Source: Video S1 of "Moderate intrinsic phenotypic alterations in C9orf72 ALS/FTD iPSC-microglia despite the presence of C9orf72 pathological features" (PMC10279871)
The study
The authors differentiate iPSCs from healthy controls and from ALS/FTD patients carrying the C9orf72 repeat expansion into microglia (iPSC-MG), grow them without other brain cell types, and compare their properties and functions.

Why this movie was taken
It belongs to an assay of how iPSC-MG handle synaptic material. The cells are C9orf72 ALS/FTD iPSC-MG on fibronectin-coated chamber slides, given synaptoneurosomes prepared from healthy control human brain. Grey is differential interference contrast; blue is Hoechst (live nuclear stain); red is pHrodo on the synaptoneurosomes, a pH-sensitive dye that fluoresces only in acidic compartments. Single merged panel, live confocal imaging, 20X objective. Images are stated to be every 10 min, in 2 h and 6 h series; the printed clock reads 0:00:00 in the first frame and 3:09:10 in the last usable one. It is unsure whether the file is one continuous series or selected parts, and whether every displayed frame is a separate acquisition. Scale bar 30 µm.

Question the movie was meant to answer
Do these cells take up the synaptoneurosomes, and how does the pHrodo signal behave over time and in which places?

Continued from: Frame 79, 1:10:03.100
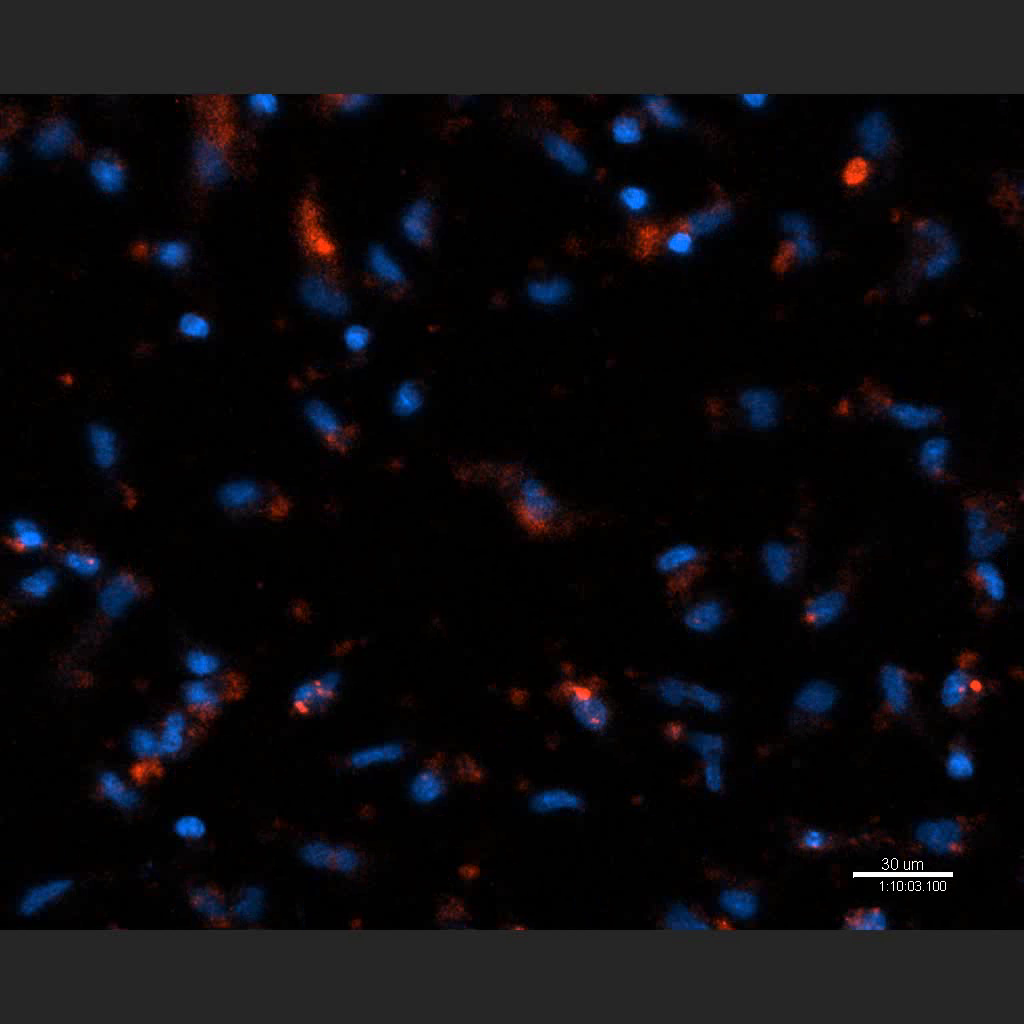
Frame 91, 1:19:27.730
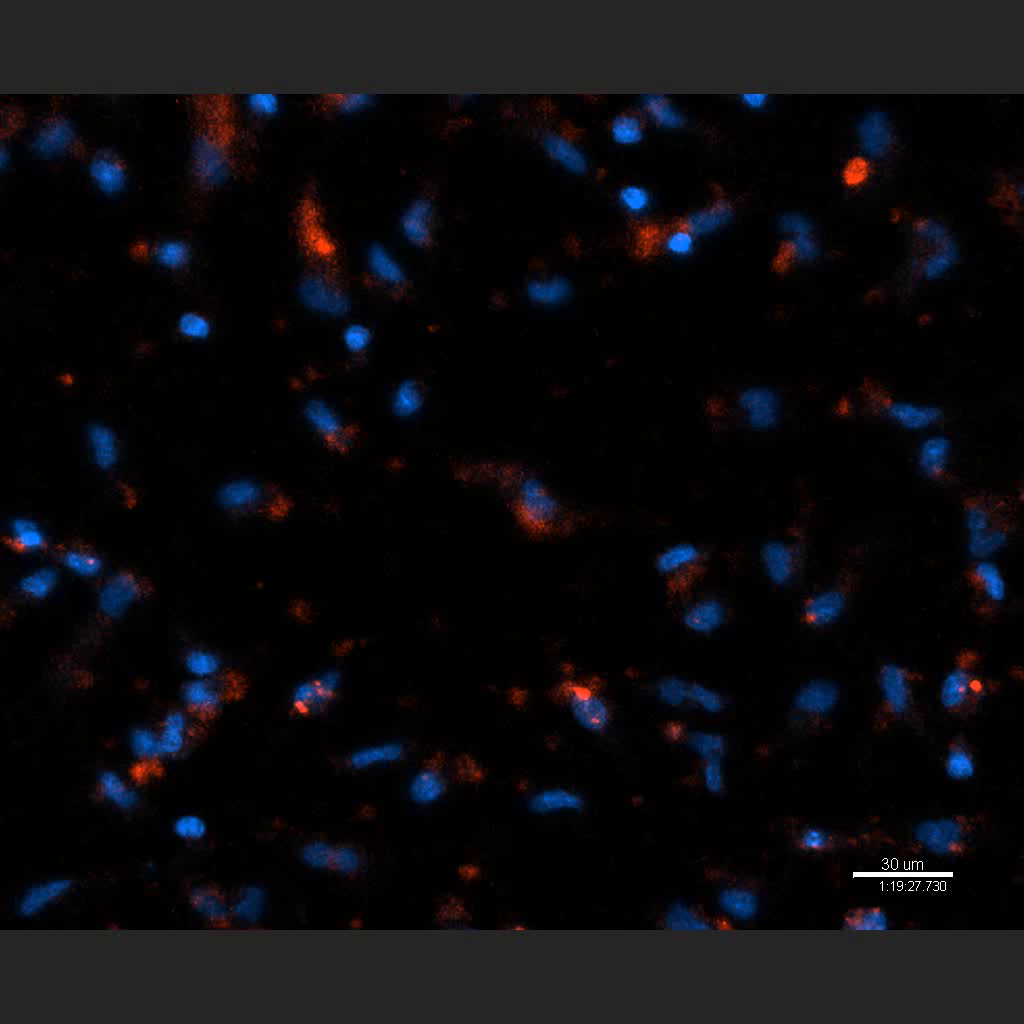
The microglia show no detectable change over these nine minutes, and as in the earlier static stretch, this most likely reflects one acquisition held on screen while the clock ran on. Nuclei keep their positions and outlines across the field, and the pHrodo spots beside the lower central and lower-left nuclei keep the same shape and brightness. Living microglia that had just shifted by up to about 13 µm would hardly all stop together, and their phagosomes would be expected to jostle even in a resting cell.

The interval therefore cannot show whether the gathered cargo stayed near the nuclei, acidified further or began to be degraded, and it is no evidence that pHrodo has reached a plateau. The unchanged contact beside the dying-type nucleus likewise says nothing about whether that neighbour was engulfing it or ignoring it.

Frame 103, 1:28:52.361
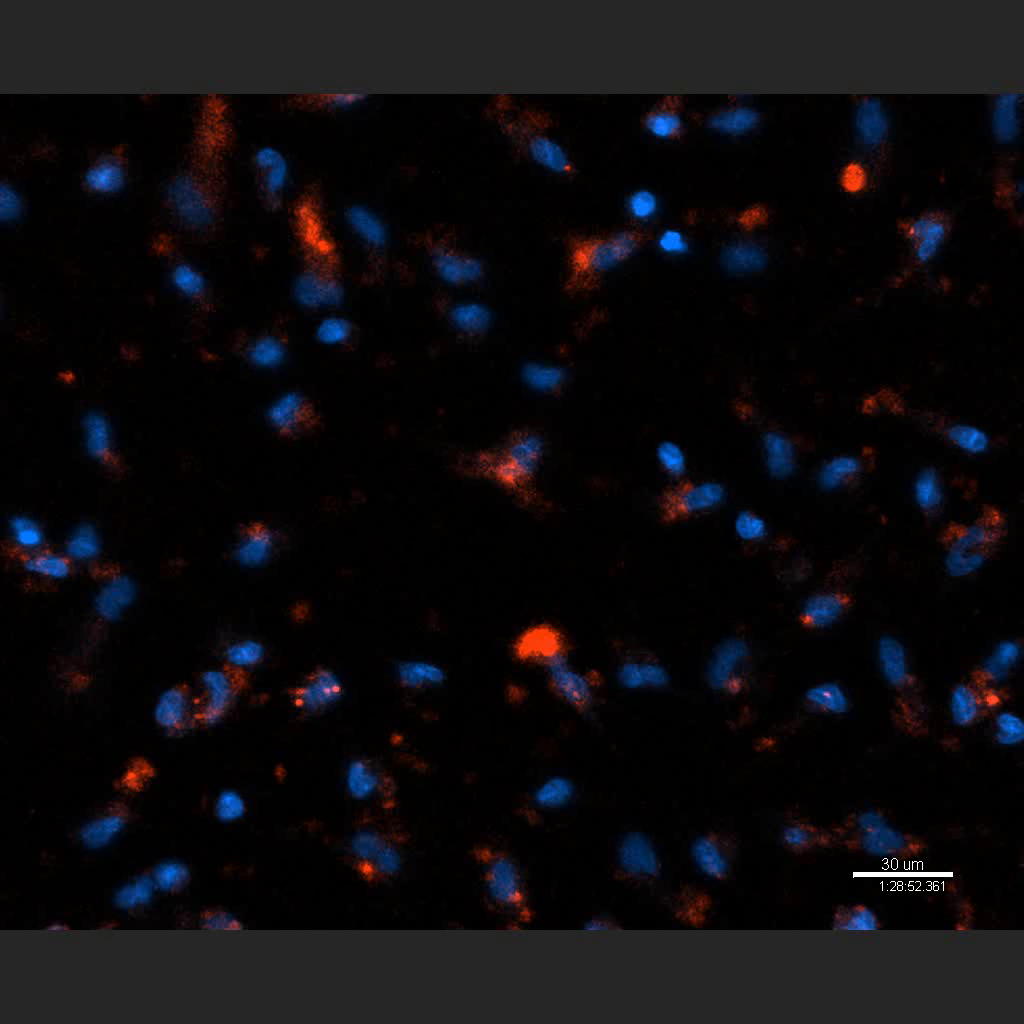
The microglia are moving again with acidified cargo aboard, and one now holds or contacts an exceptionally large acidic mass. Beside what is probably the lower central cell, whose nucleus has shifted about 10 µm, the few-micrometre pHrodo spot has given way to an intense dome roughly 15 µm wide. Several phagosomes may have merged or acidified together, or the cell may have taken up a large aggregate. Without DIC, a mass drifting against it remains possible. It lies about 15 µm from the nucleus, so the earlier inward gathering has not simply continued.

Near the dying-type nuclei, the suspected microglial neighbour appears to have slid past one, carrying its pHrodo patch along. The dying nucleus is left behind, which favours passing contact over engulfment. The central cell's cargo also travels with it. The upper-left streak holds its place, but its signal grows by about a quarter, as continued acidification or delivery would produce.

These changes appear together at 1:20, ten minutes after the previous image, and are then held, so their order is unknown.

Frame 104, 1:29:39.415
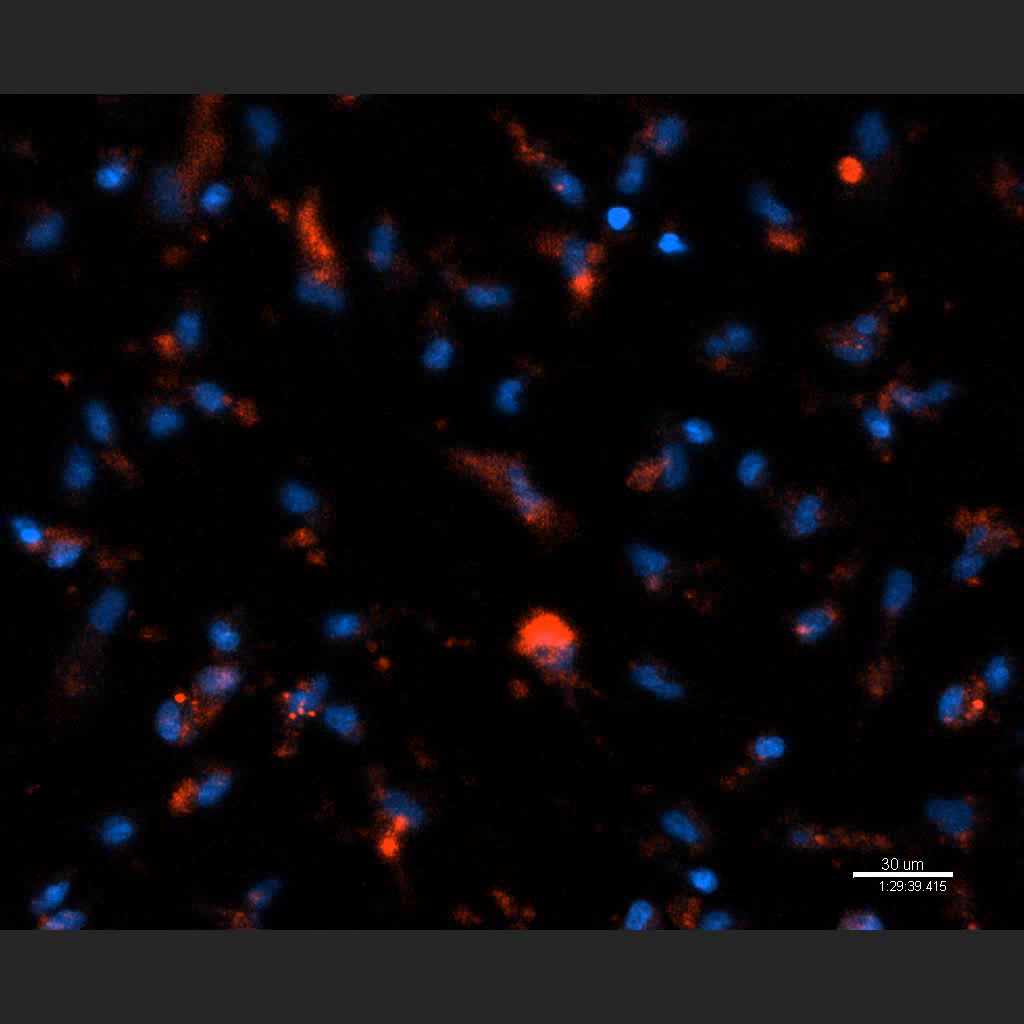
The microglia are redistributing acidified cargo, and one is now closely engaged with the large acidic mass. The clock advances only 47 seconds, but the previous image was held from 1:20, so these shifts took up to about nine minutes.

The lower central cell's nucleus has moved about 9 µm up to the mass, which has shifted only 3 or 4 µm and widened to about 18 µm. pHrodo now overlaps the nucleus, so drift against a passive cell is less likely. The cell may be spreading around a large aggregate or pulling its body toward a giant phagosome, but without DIC neither is proven.

In the upper-left cell, whose nucleus hardly moves, the pHrodo streak now reaches the nuclear edge, closing a gap of about 4 µm; with the cell in place, inward transport of phagosomes is the likeliest reason. The central cell has probably elongated, with pHrodo now on both sides of its nucleus, as if phagosomes spread along the body. A lower-left cell shows several discrete puncta around its nucleus.

One dying-type nucleus has moved about 8 µm, perhaps pushed or dragged by neighbours, but it remains compact and is not visibly engulfed.

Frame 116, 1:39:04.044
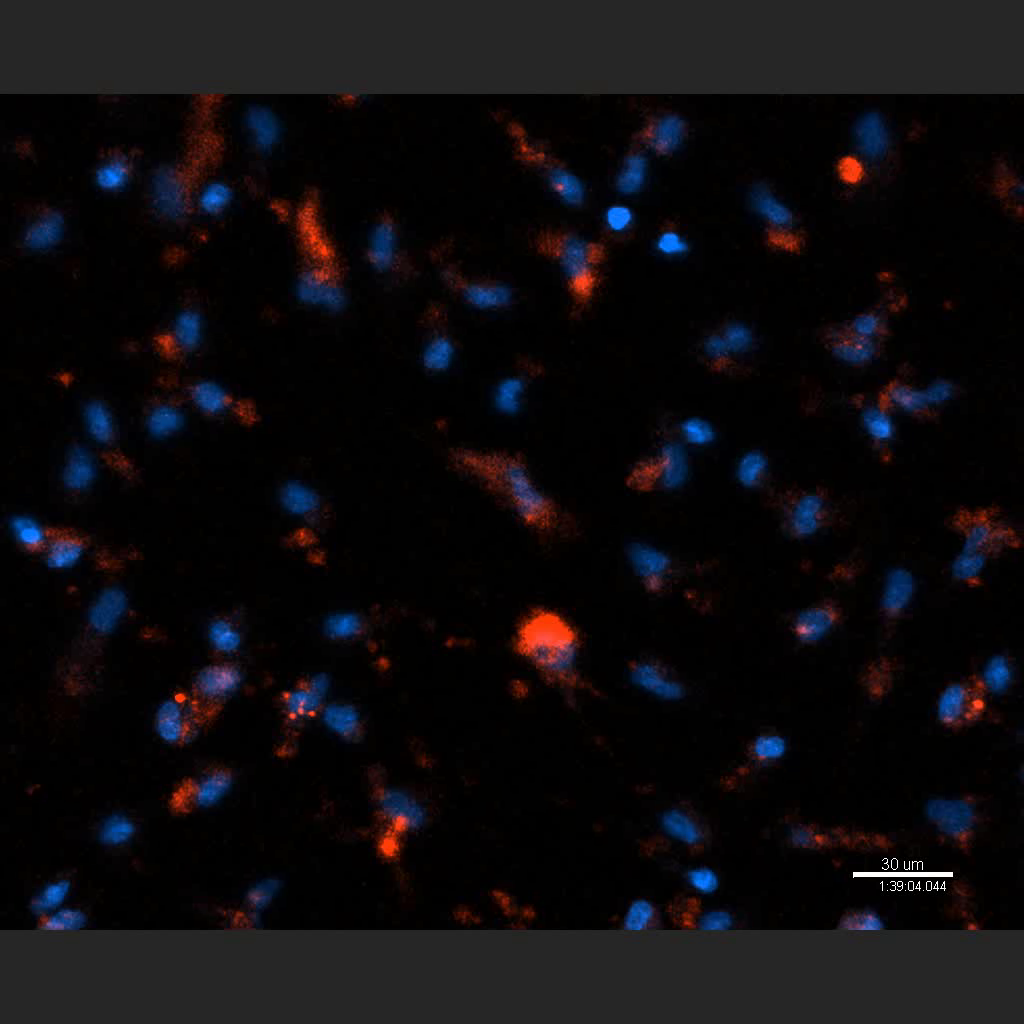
The microglia show no detectable change over these nine and a half minutes, and as in the earlier static stretches, one acquisition was most likely held on screen while the clock ran on. The large acidic mass and the nucleus pressed against it keep the same outline and overlap, the puncta around the lower-left nucleus keep their arrangement, and the central cell's pHrodo stays spread on both sides of its nucleus. Cells that had just moved by up to about 9 µm would hardly all halt together, and even resting cells would be expected to jostle their phagosomes.

The interval therefore cannot show whether the cell finished enclosing the mass, or whether cargo acidified further or began to be degraded. The mass's constant brightness is not evidence of a pHrodo plateau, and the unchanged dying-type nuclei say nothing about whether their neighbours were engaging them.

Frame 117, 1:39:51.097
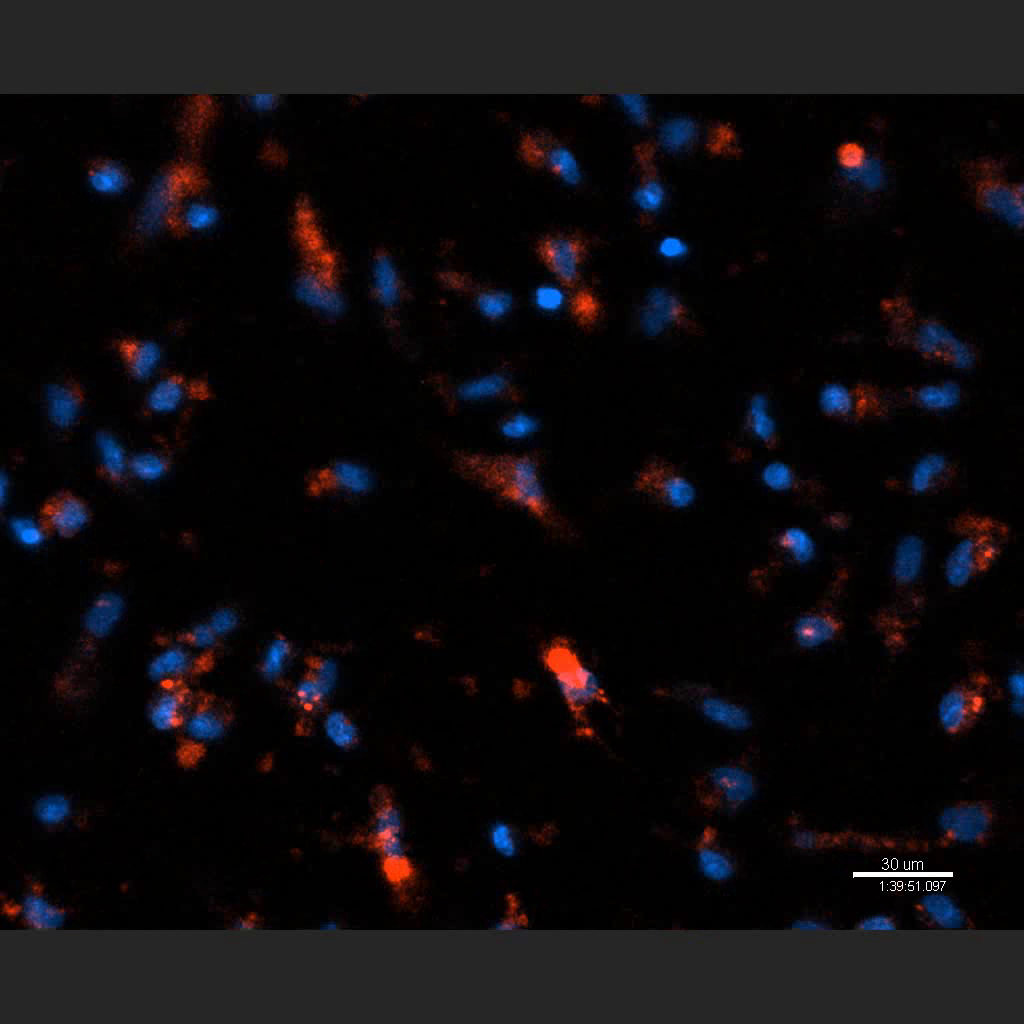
The microglia are carrying and rearranging acidified cargo, and the large mass now behaves as part of its cell. Its nucleus has moved about 12 µm and the mass has travelled a similar distance with it, which argues further against passive drift. The broad pHrodo dome has become an elongated body roughly 10 µm wide that overlaps the nucleus, with small puncta beyond. That fits a deformable phagosome compartment being squeezed or splitting into smaller vesicles as the cell moves, but a focus change could also narrow it.

At the bottom, another cell's two adjoining spots have given way to one brighter spot, perhaps by fusion or further acidification. The upper-left streak hardly changes.

One dying-type nucleus stays put. The other is gone from its site, and a similar one lies about 30 µm away beside the upper central cell's pHrodo patch. If it is the same, dragging by that cell is doubtful, because the upper central nucleus moved only about 4 µm; another cell, drift or the round cell's own motility could have carried it. Engulfment is not shown.

As before, the preceding image was held, so these changes probably took eight to ten minutes, not 47 seconds.

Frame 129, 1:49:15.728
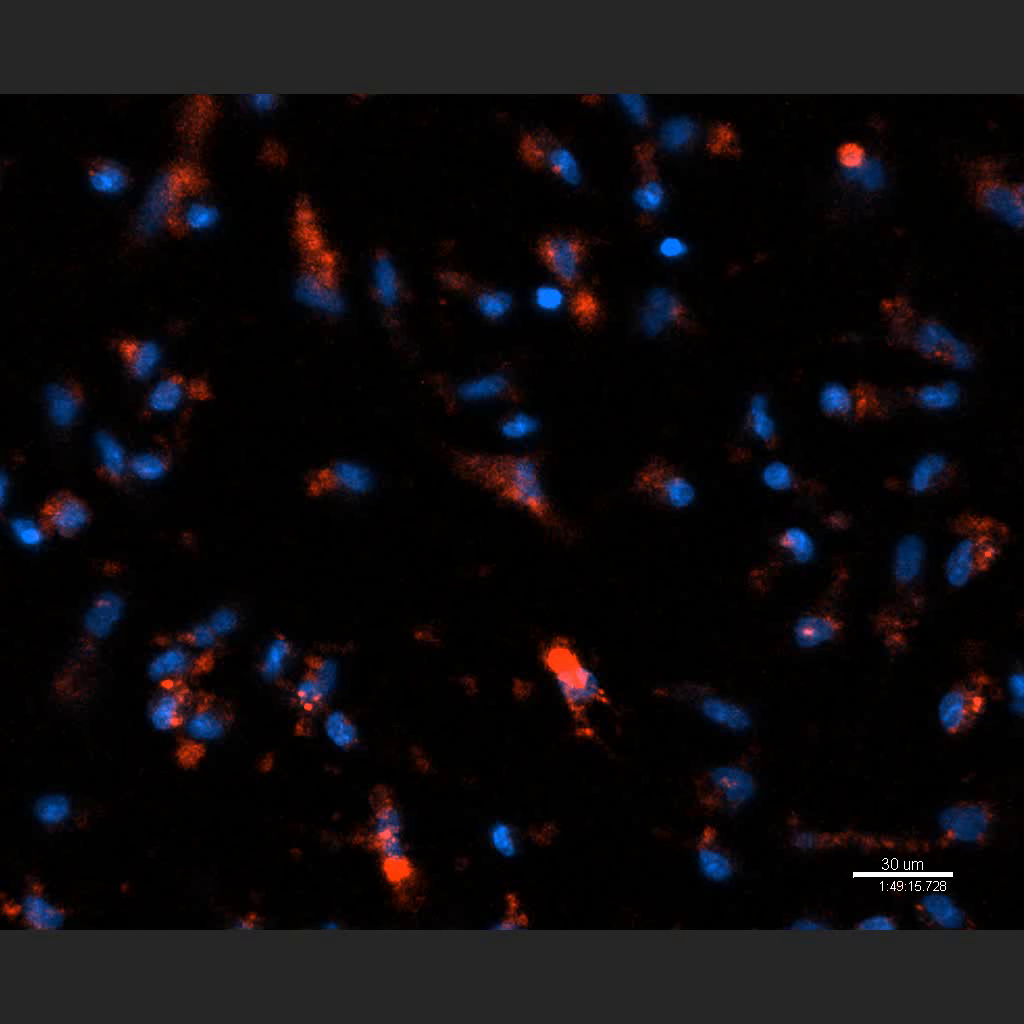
The microglia show no detectable change over these nine and a half minutes, and as in the earlier static stretches, this most likely reflects one acquisition held on screen while the clock ran on. The elongated acidic mass keeps the same outline and overlap with its nucleus, and even the fine puncta trailing beyond it stay in place, although this cell had just moved about 12 µm. The faint speckles along the long process at lower right are equally fixed, whereas vesicles in a living process would be expected to shift.

The interval therefore cannot show whether the mass is splitting into smaller vesicles, was only narrowed by a focus change, or is being degraded. The single bright spot in the bottom cell is not shown to be a stable, fused phagosome, and the dying-type nucleus beside the upper central cell's pHrodo patch gives no new evidence for dragging or engulfment.

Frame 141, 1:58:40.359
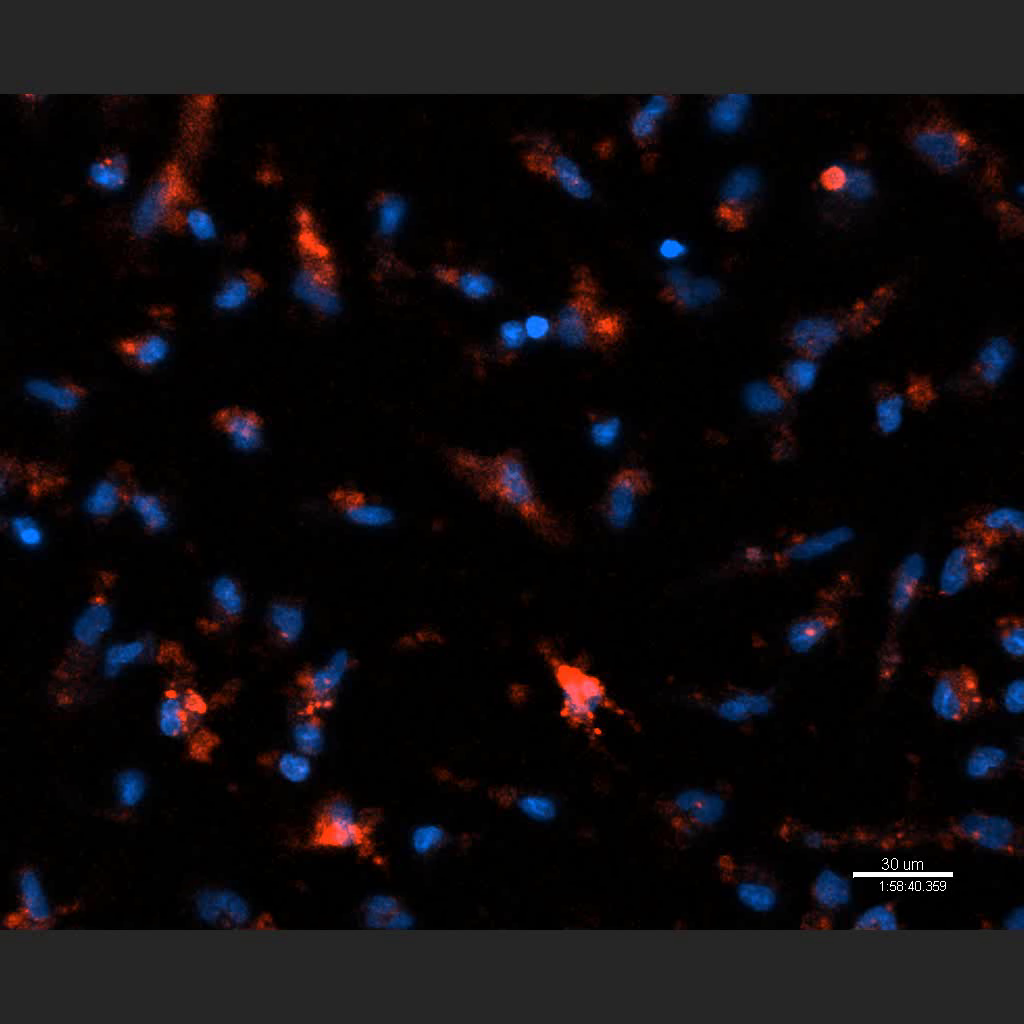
The microglia are again moving with acidified cargo, and the large mass is now more tightly associated with its cell. In the lower central cell, the elongated mass has shifted about 6 µm, become irregular and now covers most of the nucleus, with more puncta along one side. Vesicles budding from a phagolysosome or smaller phagosomes clustering around it would both fit. At the bottom, what is probably the same cell has moved about 16 µm, and its compact spot has become a broader bright area, so the suggested fusion was not lasting or was only overlap.

At upper right, a smooth, round pHrodo-bright body about 7 to 8 µm wide shifts about 9 µm yet stays against the edge of the faint nucleus it already touched at 1:39, and keeps its size and brightness. Staying with a moving cell fits a vacuole-like phagosome, but a particle stuck to the surface would do the same.

Beside the upper central cell, the dying-type nucleus has shifted about 9 µm and is now flanked by two other nuclei. Pushing or dragging fits; engulfment is still unproven.

These changes appear together at 1:50, and that image is then held.

